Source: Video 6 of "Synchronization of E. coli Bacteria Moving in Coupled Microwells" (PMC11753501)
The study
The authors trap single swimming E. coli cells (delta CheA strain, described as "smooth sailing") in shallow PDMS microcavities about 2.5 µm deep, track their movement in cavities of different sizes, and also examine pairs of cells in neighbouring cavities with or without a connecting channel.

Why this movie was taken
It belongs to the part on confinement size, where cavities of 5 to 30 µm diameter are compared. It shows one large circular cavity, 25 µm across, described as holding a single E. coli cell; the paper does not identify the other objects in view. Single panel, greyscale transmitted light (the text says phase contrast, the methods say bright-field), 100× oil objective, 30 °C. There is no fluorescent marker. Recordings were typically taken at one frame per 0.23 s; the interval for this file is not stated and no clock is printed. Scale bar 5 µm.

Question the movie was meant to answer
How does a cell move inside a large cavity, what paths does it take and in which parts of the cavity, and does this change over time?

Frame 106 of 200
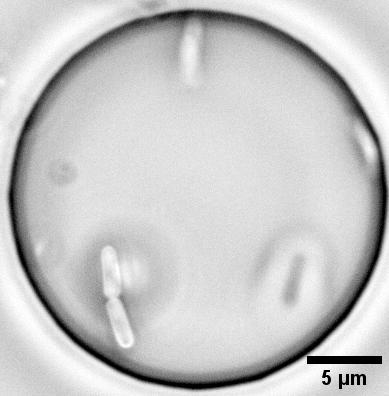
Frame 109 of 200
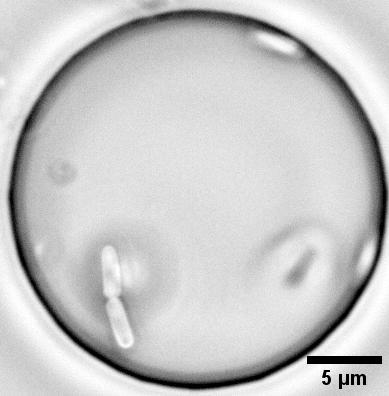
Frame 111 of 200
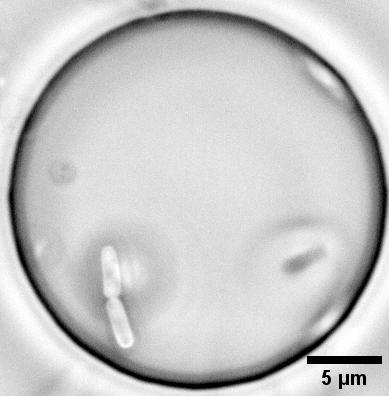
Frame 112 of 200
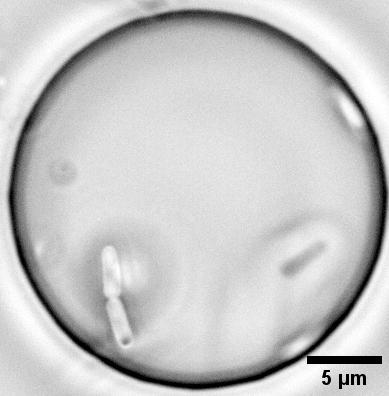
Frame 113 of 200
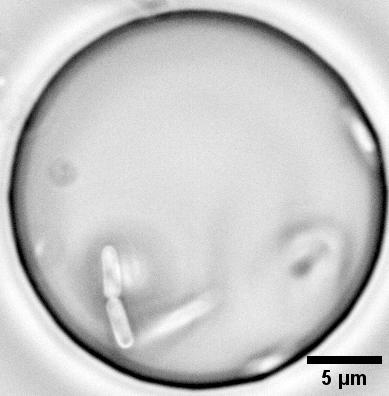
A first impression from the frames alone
The cavity is not closed: swimmers cross the wall line, so its long-term occupant may be held by a surface rather than by walls. Seen: cells cross the wall outline at frames 101-102 (in), 112-113 (in), 118-119 (out) and 182-183 (out), and blurred cells cross the field without being turned by the wall. The tracked cell still stays inside for about 180 frames. It leaves only after its curved path becomes nearly straight and its image fades near the wall (frame 182). Established: E. coli near one surface is hydrodynamically trapped and circles. Inference: the wall may act as a barrier only at some depths, with fluid above or below it. The cell would then be retained by attraction to one surface, and lifting off that surface would be the escape step. The background describes one cell trapped in the cavity, so this would change what confinement means for this recording.

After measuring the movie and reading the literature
Swimmers enter and leave wells open by design
The round wells open on one side into the bacterial suspension, so cells swim in and out over the rim, and the one long-staying cell circled steadily well inside the wall until its path straightened and it crossed the wall line; why it left is untested.

What cannot be settled comes first: the movie gives no height, so whether the resident was held by a surface and lifted off before leaving is not tested. The one image test available, dimming and broadening before exit, did not support it.

The crossings are real. All 4 of 4 named by the first reader are there: in at 101-102 and 111-113, out at 117-119 and 182-184. One correction: the cell that leaves at 183 probably comes back. A dark body slides along just outside the top wall in 184-186 and a cell enters at 187, clockwise of the exit. One cell arcing over the land is the simplest reading, from one event.

Open wells are the design. They are dishes 2.5 um deep, cast in PDMS, with suspension pipetted on top; the sealed part is the whole chamber. The paper says cells are sieved from the bulk and stay about a minute on average whatever the diameter, and plots residence from seconds to the 2-minute cut-off. Video 1 shows traffic in and out of 8 um wells; it is the one of five opened movies where this was scored. So "not closed" does not overturn the paper's use of "trapped".

The idea that a surface holds the resident is likely but ordinary, and rests on one cell. In frames 2-87 it turned the same way in 69 of 69 usable steps, 37 degrees per frame, on a radius near 5 um, well inside the wall. That matches known circling of E. coli at flat surfaces. Before exit its image broke up at 174-175, it slowed beside the stuck pair, and 2 of the next 3 turns were near zero; after re-entry it ran straight and faster. Against lift-off: it dimmed as much at 67-69, 77-79 and 161-162 without leaving, and did not broaden before exit. Contact with the stuck pair is a live rival, although 4 of 4 earlier passes did not free the cell. Cells were also guided by the side wall at 106-136 and 142-151.

Nearest papers opened: long surface residence at near-zero tumble bias, and circling, wall-following and escape jumps of E. coli in PDMS chambers. The source's Fig S11a plots a similar spiral plus wall loop. What is left is one probable out-and-back arc. For readers of the movie, the practical point is that more than one swimmer is inside during much of frames 102-136, though the caption names a single cell.

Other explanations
1. Overlay: crossing cells swim only in a plane well above the well. Fits blurred swimmers (114-117, 185-190). Does not fit the 101-102 newcomer (n = 1): its focus was like the resident's (peak 26-34 at 103-105) and two wall-followers are present from 107 on. 0.1 as the full account.
2. Leak in a well meant to be closed: against fabrication text and Video 1. 0.02.
3. Contact with the stuck pair redirected the resident (turns 55, 68, -30 deg and about 2 um/frame at 176-179). Against: the image broke up about 5-7 um before the pair, and it kept circling after 4 of 4 earlier passes (3-4, 13-15, 23-24, 52-53). 0.35.
4. The cells at 183 and 187 are different cells: 0.2.

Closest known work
PMC11753501 (source, opened): same wells, open by construction, spiral and wall-following, finite residence. Does not describe how a cell leaves.
PMC12442700 (opened, passages): nearest for retention. E. coli circles at a flat surface; residence is longest near zero tumble bias, some beyond 207 s; tumbling is named the main escape. Differs: 3D tracking, no wells.
PMC8092623 (opened, passages): nearest for behaviour. E. coli in PDMS chambers follows walls, circles, and makes wall-escape jumps with straight paths between heights. Differs: roofed 4-6 um chambers.
PMC4438609 (seen in search only): circling curvature depends on surface slip.
Left as new: one probable out-and-back arc of one cell over the rim.

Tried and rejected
Fading as a sign of lift-off: rejected, since similar dimming occurred without exit and the image did not broaden. First well detector for Video 1 was off-centre, counts discarded, replaced by a check. One script printed no numbers, partly rerun. Automatic tracking at 89-99 failed and was excluded. The dark object was not used as a height marker because its focus sign is uncalibrated. Spiral-to-wall switching after the encounter at 103: one event, uncertain identity. Video 5 has a drawn track overlay, so only the area outside wells was judged.

